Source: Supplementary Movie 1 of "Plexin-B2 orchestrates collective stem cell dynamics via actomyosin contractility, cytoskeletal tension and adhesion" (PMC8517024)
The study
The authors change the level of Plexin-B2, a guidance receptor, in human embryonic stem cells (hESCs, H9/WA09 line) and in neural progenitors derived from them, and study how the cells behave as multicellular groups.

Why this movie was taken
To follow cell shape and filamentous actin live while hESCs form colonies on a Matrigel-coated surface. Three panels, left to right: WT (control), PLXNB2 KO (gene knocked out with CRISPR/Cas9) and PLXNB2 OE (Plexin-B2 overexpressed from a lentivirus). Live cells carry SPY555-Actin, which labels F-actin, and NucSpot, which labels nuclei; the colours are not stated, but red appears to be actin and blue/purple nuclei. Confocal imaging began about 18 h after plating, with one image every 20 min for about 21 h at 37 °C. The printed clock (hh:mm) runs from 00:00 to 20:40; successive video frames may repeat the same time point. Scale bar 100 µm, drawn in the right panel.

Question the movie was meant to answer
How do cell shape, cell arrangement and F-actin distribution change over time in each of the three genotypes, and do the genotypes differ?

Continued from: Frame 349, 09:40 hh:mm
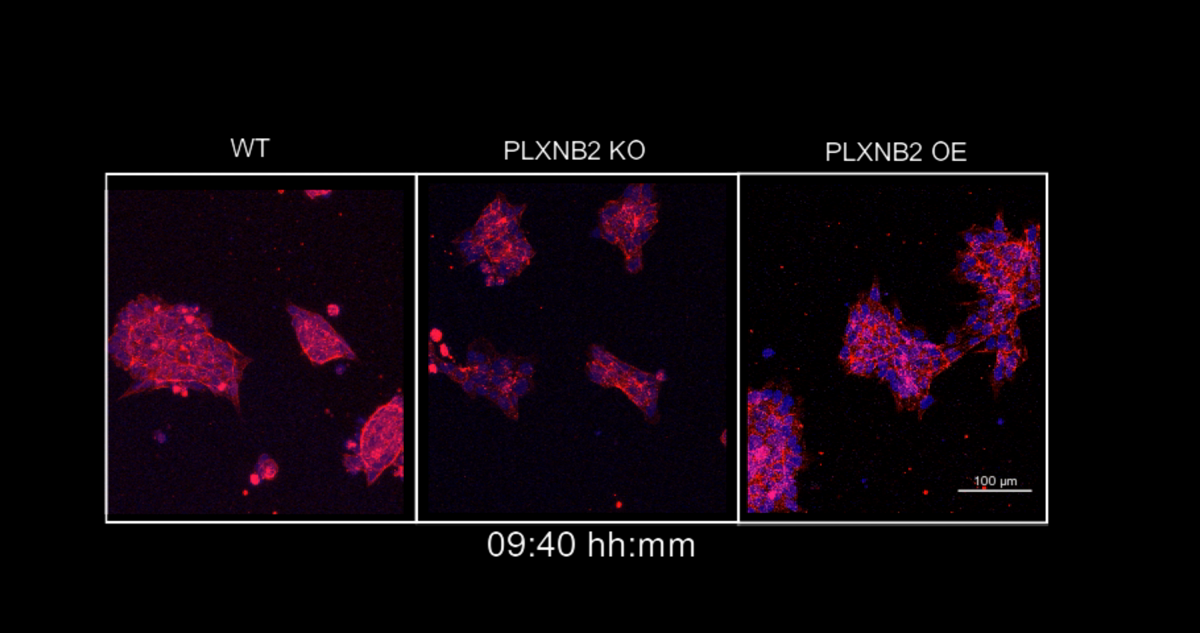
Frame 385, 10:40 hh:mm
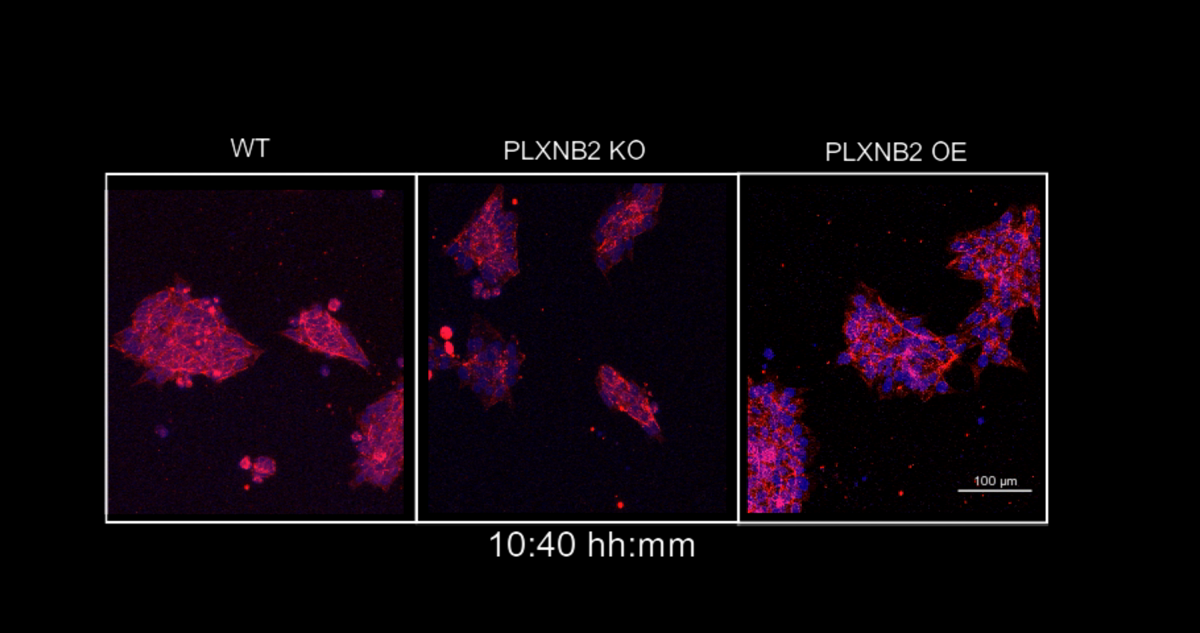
Cell groups are exchanging one set of footholds for another, so islands change their long axis within 20–40 min. WT cells show this in sequence: the left colony loses its long lower corner by 10:20, then draws out a new point facing the detached island by 10:40. That island rounds its upper end at 10:00, keeps its opposite tip, and extends a new point toward the colony by 10:40. The right colony loses its smooth F-actin rim and splays out, probably as margin tension gives way to protrusion.

KO cells stretch the central bar into a thin spindle with a straight F-actin cable at 10:20, then its upper tip recoils within one step, as expected if a loaded adhesion releases.

In OE, the bridge is reeled in rather than clearly broken: the two masses now lie almost against each other with at most a short contact, while long F-actin cables run through the central mass toward it. Contraction across the bridge probably drew them together, though spreading of the upper mass's lower lobe could also have narrowed the gap.

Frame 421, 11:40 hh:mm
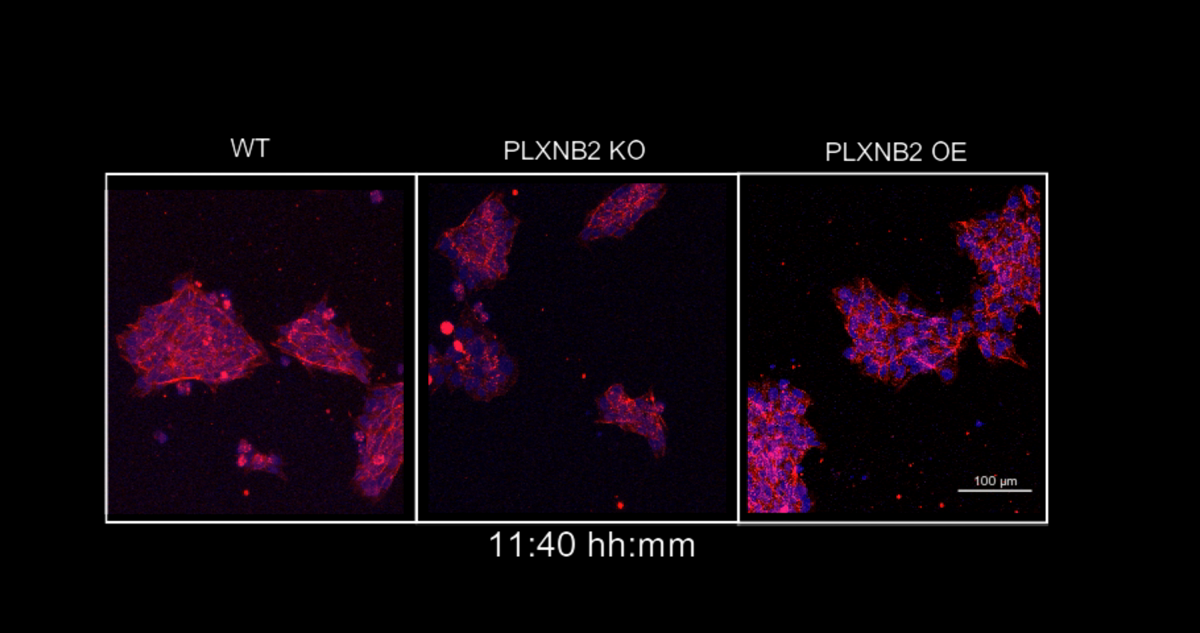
Cell groups are probing the gaps between them, and how far they get depends on whether a new point holds or is withdrawn. In WT, the left colony and the detached island bring facing points almost into contact by 11:00–11:20, but the island's end blunts and a narrow gap remains at 11:40, so no stable junction is evident. The left colony meanwhile builds a continuous F-actin arc along its lower edge, probably a shared cable between corner adhesions.

KO cells also build such edges: the upper-left island forms a straight F-actin border at 11:20, then loses it as it broadens. The central spindle blunts by 11:00, then splays into a bent, many-pointed island.

In OE, the short contact between the masses persists as a neck of cells, so cohesion there survives. The central mass's long cable breaks into shorter bundles by 11:00; its margin becomes pointed and concave at 11:20, then partly relaxes, probably as tension is redistributed. Cable formation and loss therefore occur in all three genotypes.

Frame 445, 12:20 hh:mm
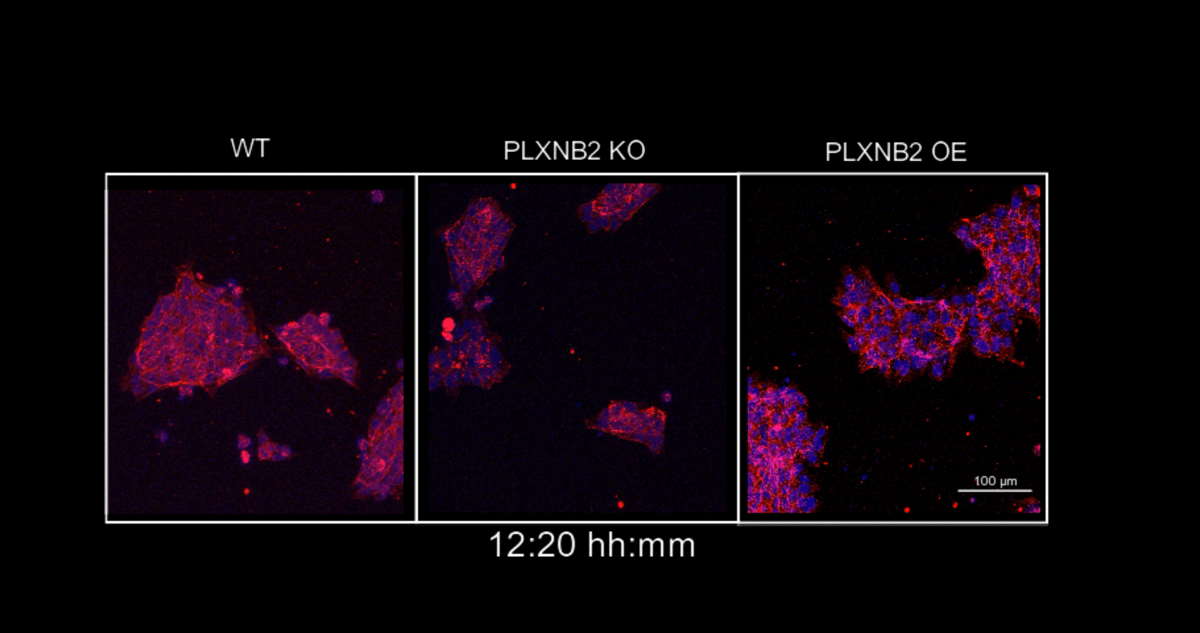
The OE cells are consolidating the neck between their two masses while tension gathers along its concave side. By 12:00 the central mass's right flank lies closer to the upper mass's lower lobe, and by 12:20 cells fill much of the notch between them, probably by extending cadherin contacts. F-actin along the upper margin, in short segments at 11:40, forms a longer curved cable by 12:20, with a pointed end beyond it that probably anchors the arc. Inside, long bundles give way to a patchier mesh.

KO cells also rebuild an edge under tension: at 12:00 the bent central island carries a straight F-actin cable along its lower border while its upper border is still notched. By 12:20 it fills that notch and becomes a wedge with a drawn-out left point. The rounded cell that had clung to its flank now sits clear of the corner, so a weakly attached cell has been left behind. The upper-right island blunts its tip.

In WT, the left colony gives up its left corner and raises a new upper point, while the detached island shortens. A faint F-actin process spans the gap between them at 12:20, but no broad junction forms, so WT cells are still probing.

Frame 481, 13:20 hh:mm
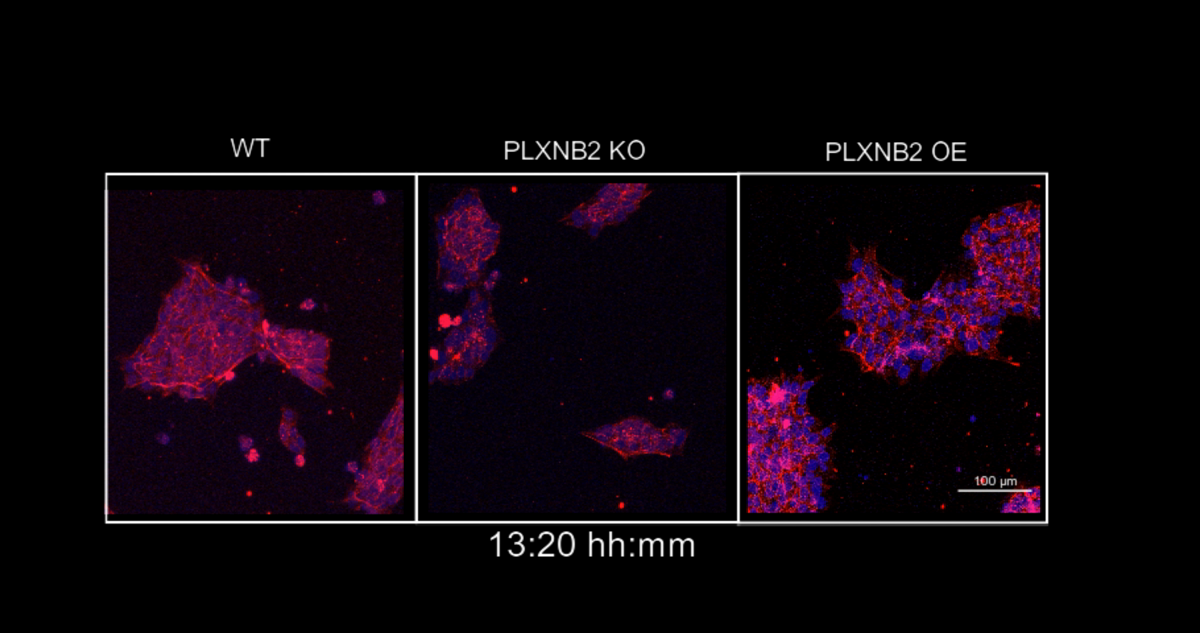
WT cells turn probing into a join. The facing tips of the left colony and the detached island are still separated at 12:40, meet by 13:00, and form a wider neck by 13:20, probably as new cadherin contacts recruit F-actin. The island fans out at its far side by 13:00, then tapers, with F-actin cables running from the neck toward its outer corner. This suggests the young junction already bears load between the colony and Matrigel adhesions, although its durability is untested. Merging between separate groups is therefore not special to OE. A rounded cell leaves the island's upper edge by 12:40.

KO cells retain both contraction and grip: the central wedge shortens by 12:40, then stretches into a two-pointed spindle with a curved F-actin lower edge. The lower-left group narrows and reaches toward its rounding upper neighbour.

OE cells broaden their neck, reshaping the smooth concave margin into a V-shaped notch, while the central mass's upper corner sends out spikes. The upper mass rounds its margin, so tension is probably being redistributed as the groups consolidate.

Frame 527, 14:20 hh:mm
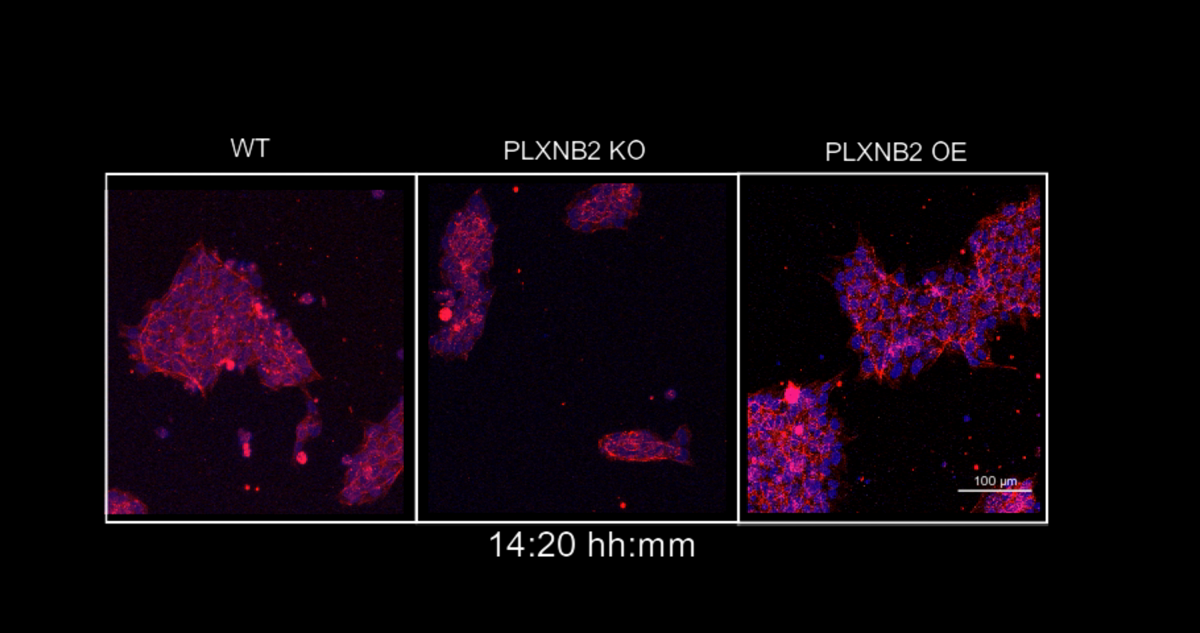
WT cells turn their young neck into a full merger. The neck widens by 13:40, and by 14:20 the former island shares an almost straight outer edge with the colony. The F-actin cables that ran through the neck give way to a finer mesh, probably because spreading junctions share the load among more cells. The join is therefore proving durable. Below it, a small cell group that was separate at 13:20 sends out a thin process by 13:40, then stretches until it reaches the island's pointed corner by 14:20, at most a slender contact whose strength is untested.

KO cells also join: the two left-hand groups close their gap into one column. The central spindle loses its sharp point by 14:00, leaving F-actin cables along both long sides, then bulges there while its opposite end stays splayed, as expected if only one foothold released. The upper-right island rounds up.

OE cells keep their broad neck, while the central mass and lower-left group extend toward each other, without clear contact.

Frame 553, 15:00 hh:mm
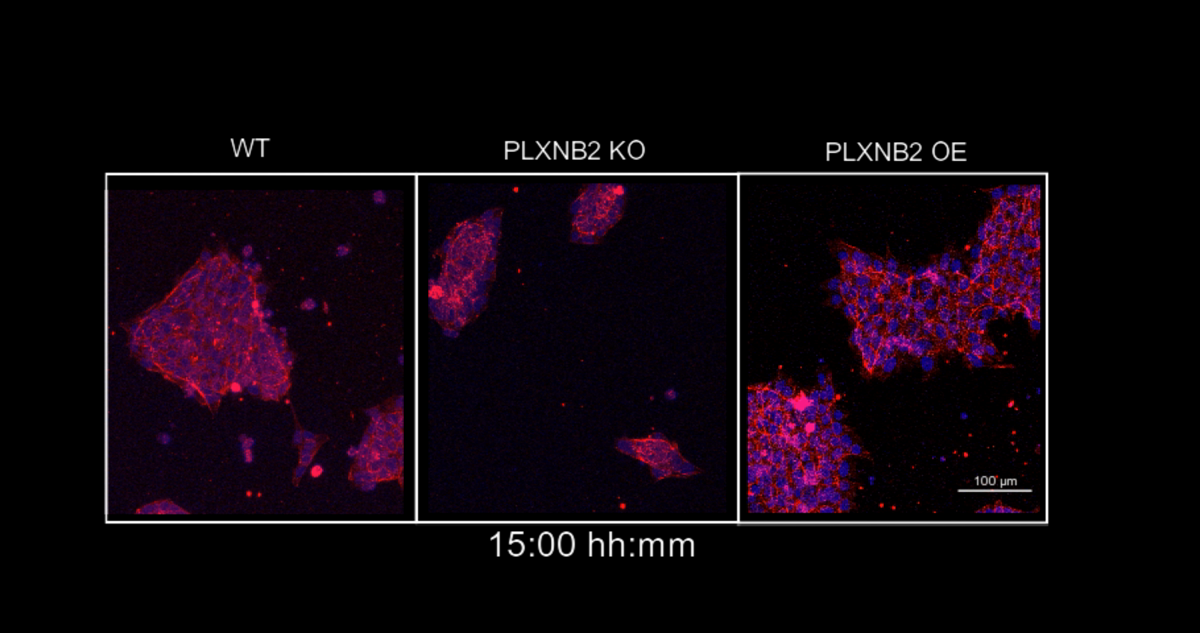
Cell groups are consolidating their recent joins while tension tests the thinnest links. WT cells blunt the merged island's pointed corner, yet the slender process from the small group stays straight and persists at 15:00. The small group also draws out a second point toward the right colony, which suggests that Matrigel grip is stretching it between several footholds. The process could still be anchored to the surface rather than to the island, so a true junction remains unproven. A straight F-actin cable now crosses the merged colony near the old join, so tension has not been shared out evenly for good.

KO cells turn their joined column into a compact oval, showing that the new contact withstands contraction. The central spindle first extends its far lower corner, then gathers in its splayed end and becomes a shorter, two-pointed island.

OE cells swing the central mass's spike sideways into a new corner, while F-actin cables line its concave upper edge. The lower-left group extends a fresh spike but remains separate.

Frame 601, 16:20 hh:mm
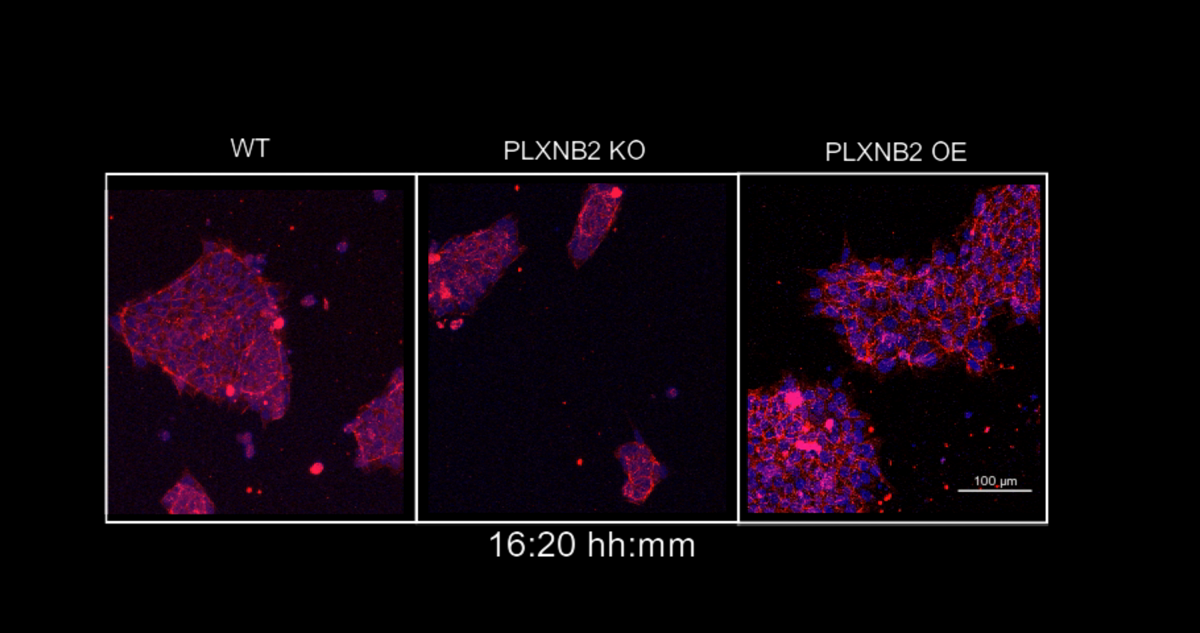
WT cells settle the question left at 15:00: the slender process shortens by 15:40, the small group reaches the merged island's corner by 16:00 and joins it as a lobe by 16:20, then flattens into one shared, tapered corner as the interval ends. This supports a real, load-bearing link, probably a cadherin contact through which contraction pulled the group in, although the group's own crawling could have helped. The colony's opposite corner sharpens, so this merger proceeds without general rounding.

KO cells keep exchanging footholds. The central island splays into a four-cornered sheet by 16:00, then folds into a crescent by 16:20. The thin spike it leaves behind contains an elongated nucleus, so it is a stretched cell still gripping Matrigel while the island moves away, not just a retraction fibre. The upper-left group swings obliquely toward a new point, with small rounded cells or fragments left at its trailing side, while its neighbour draws out a tail.

OE cells keep their broad neck. The lower-left group rounds its margin and withdraws a thin process from the gap, so it remains separate, while the central mass trades its sharp lower corner for a blunter edge with short spikes.

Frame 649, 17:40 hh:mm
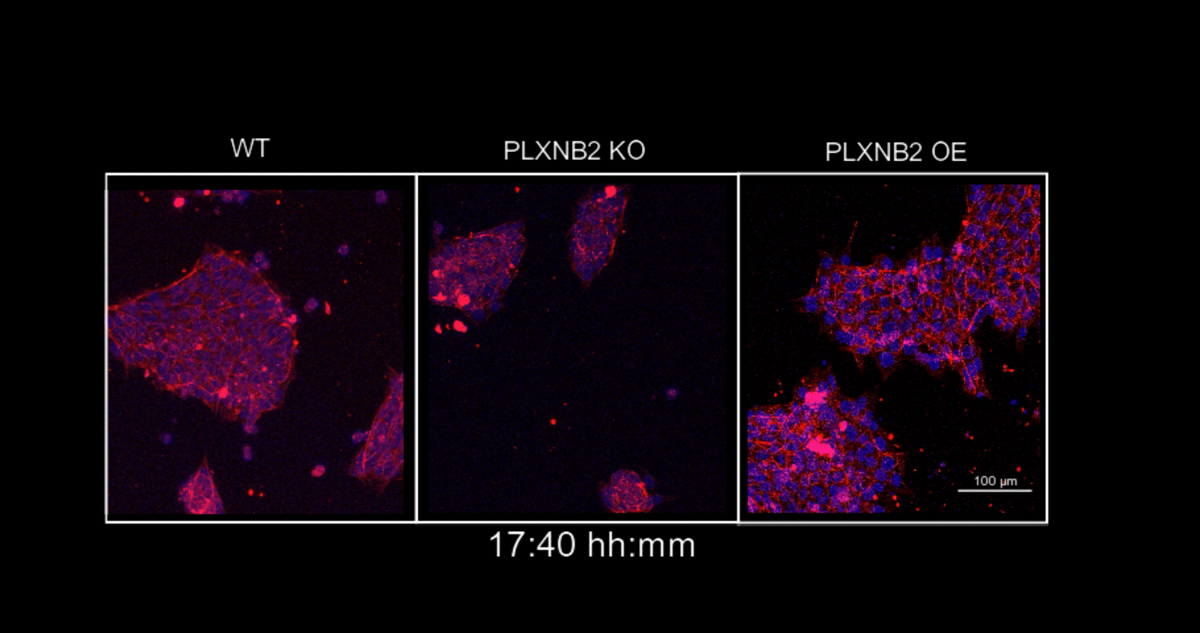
OE cells are concentrating tension into a new arm while sharing it out elsewhere. The lobe at the central mass's lower corner gains footing by 17:00 and is drawn into a narrow arm by 17:40. F-actin bundles run along the arm and curve around the notch beside it, as expected if leading cells grip Matrigel while the mass pulls back. Inside the mass, the star-like bundles near the upper margin give way to a finer mesh around cell borders. The lower-left group sends thin processes into the gap, then withdraws them, so it stays separate.

KO cells pull in the stretched trailing cell between 17:00 and 17:20, and the crescent closes into a compact island that stretches briefly, then rounds again. The upper-left group stays broad, with rounded bodies still outside its trailing side.

WT cells absorb the recently shared corner into a broad flank by 17:00, so that merger is holding. By 17:40 the margin there sends out a new short process, and the nearer of two small rounded bodies that had lain just outside it is now on its tip. The right colony narrows into a spindle with lengthwise F-actin cables, so local stretching persists alongside this smoothing.

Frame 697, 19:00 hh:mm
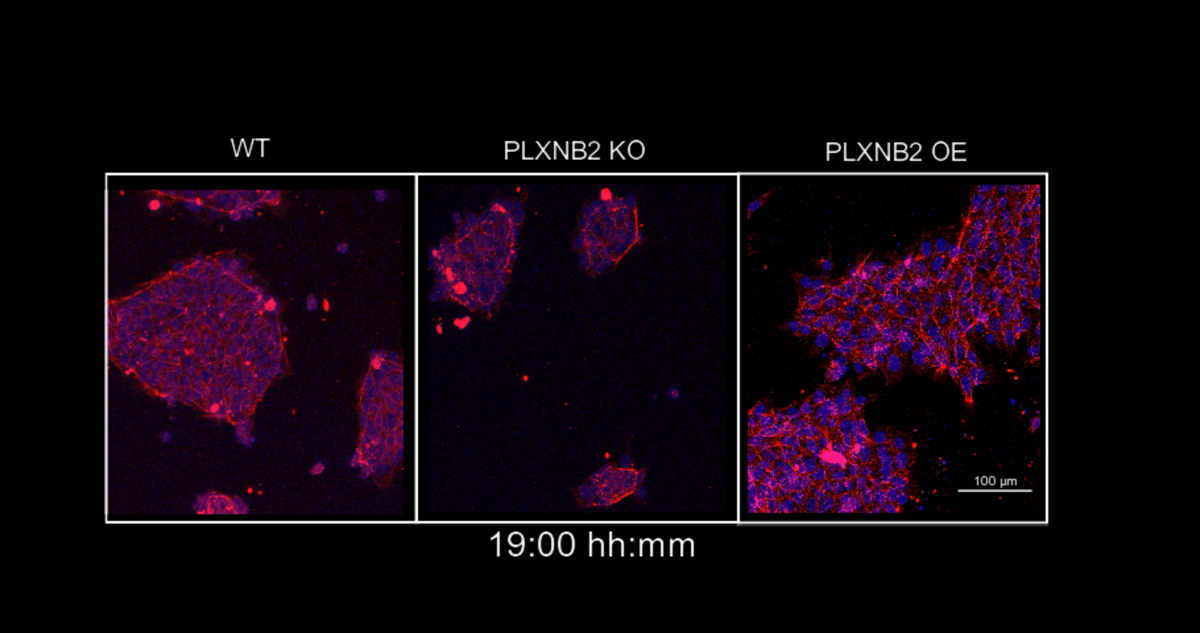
OE cells are narrowing the gap to the lower-left group from both sides. That group spreads upward, and at the very end of the interval a cell at the central mass's lower corner reaches out toward it, leaving at most a very slender contact. The arm beside the notch stays extended and gains a bright F-actin focus at its tip from about 18:40, probably a strongly loaded foothold. The curved cable above it breaks up as the notch fills, as expected if new cell contacts share that tension.

WT cells extend the colony's short process until the second rounded body joins its tip at about 18:20. The process then shortens with both bodies attached, and as the interval ends they are drawn into one stub. Cadherin contacts are the likely link, but these bodies had hardly moved for hours, so the colony probably does the pulling and their viability is uncertain. The right colony broadens from its spindle, while the lower small group retracts its spike.

KO cells still build taut edges. The upper-right island loses its tail and forms a thick F-actin cable along one side by 19:00, and the lower island stretches, rounds, then stretches again. KO groups therefore keep contracting and gripping but remain separate here, where wide gaps could limit merging.

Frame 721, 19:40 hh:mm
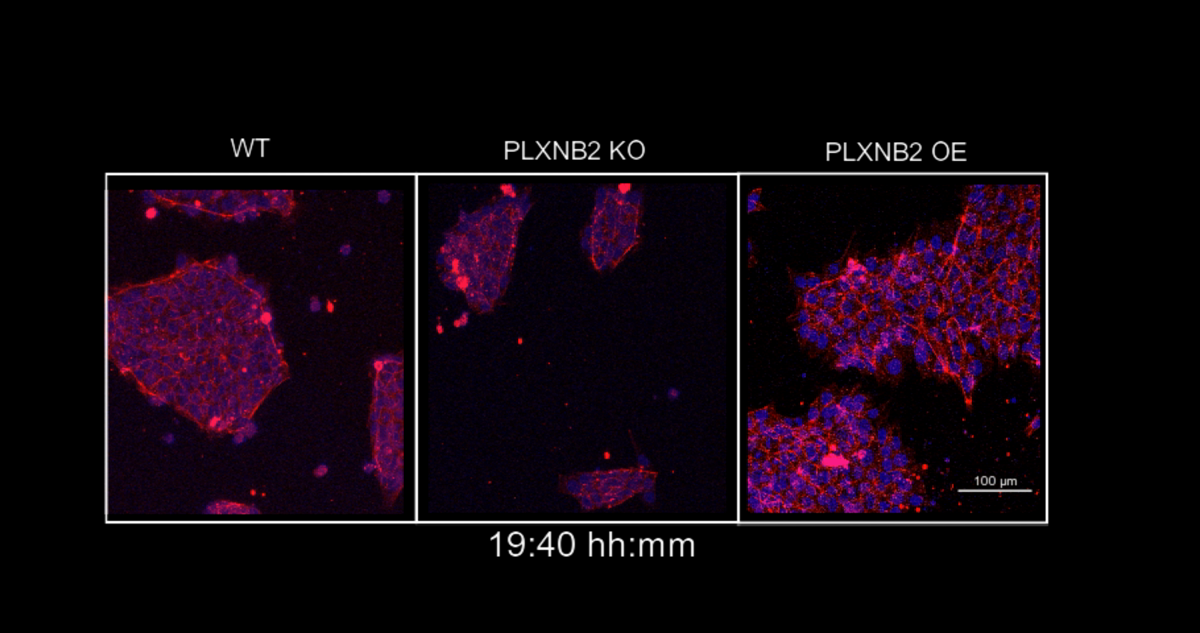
OE cells lose the tentative link across the gap: the reaching cell still nearly spans it at 19:20, but by 19:40 a clear space separates the two masses. A contact seen in only one image was therefore not a stable junction, although whether the cell withdrew or joined the lower group is unclear. The neighbouring arm keeps its tip in place while long F-actin bundles converge on it, supporting a loaded foothold. The central mass's left margin rounds, leaving fine spikes.

WT cells draw the captured stub against the colony, and the concave edge beside it straightens, with a continuous F-actin cable by the end of the interval. Margin contraction probably pulled the corner in, while rounded cells remain outside the cable. The right colony narrows along a similar taut edge.

KO cells also redistribute tension: the upper-right island narrows as its prominent cable fades from one flank and F-actin builds along the lower and opposite edges. The lower island stretches between corners, and a single cell at one corner extends a thin spike. Taut edges are thus still shared by all genotypes.

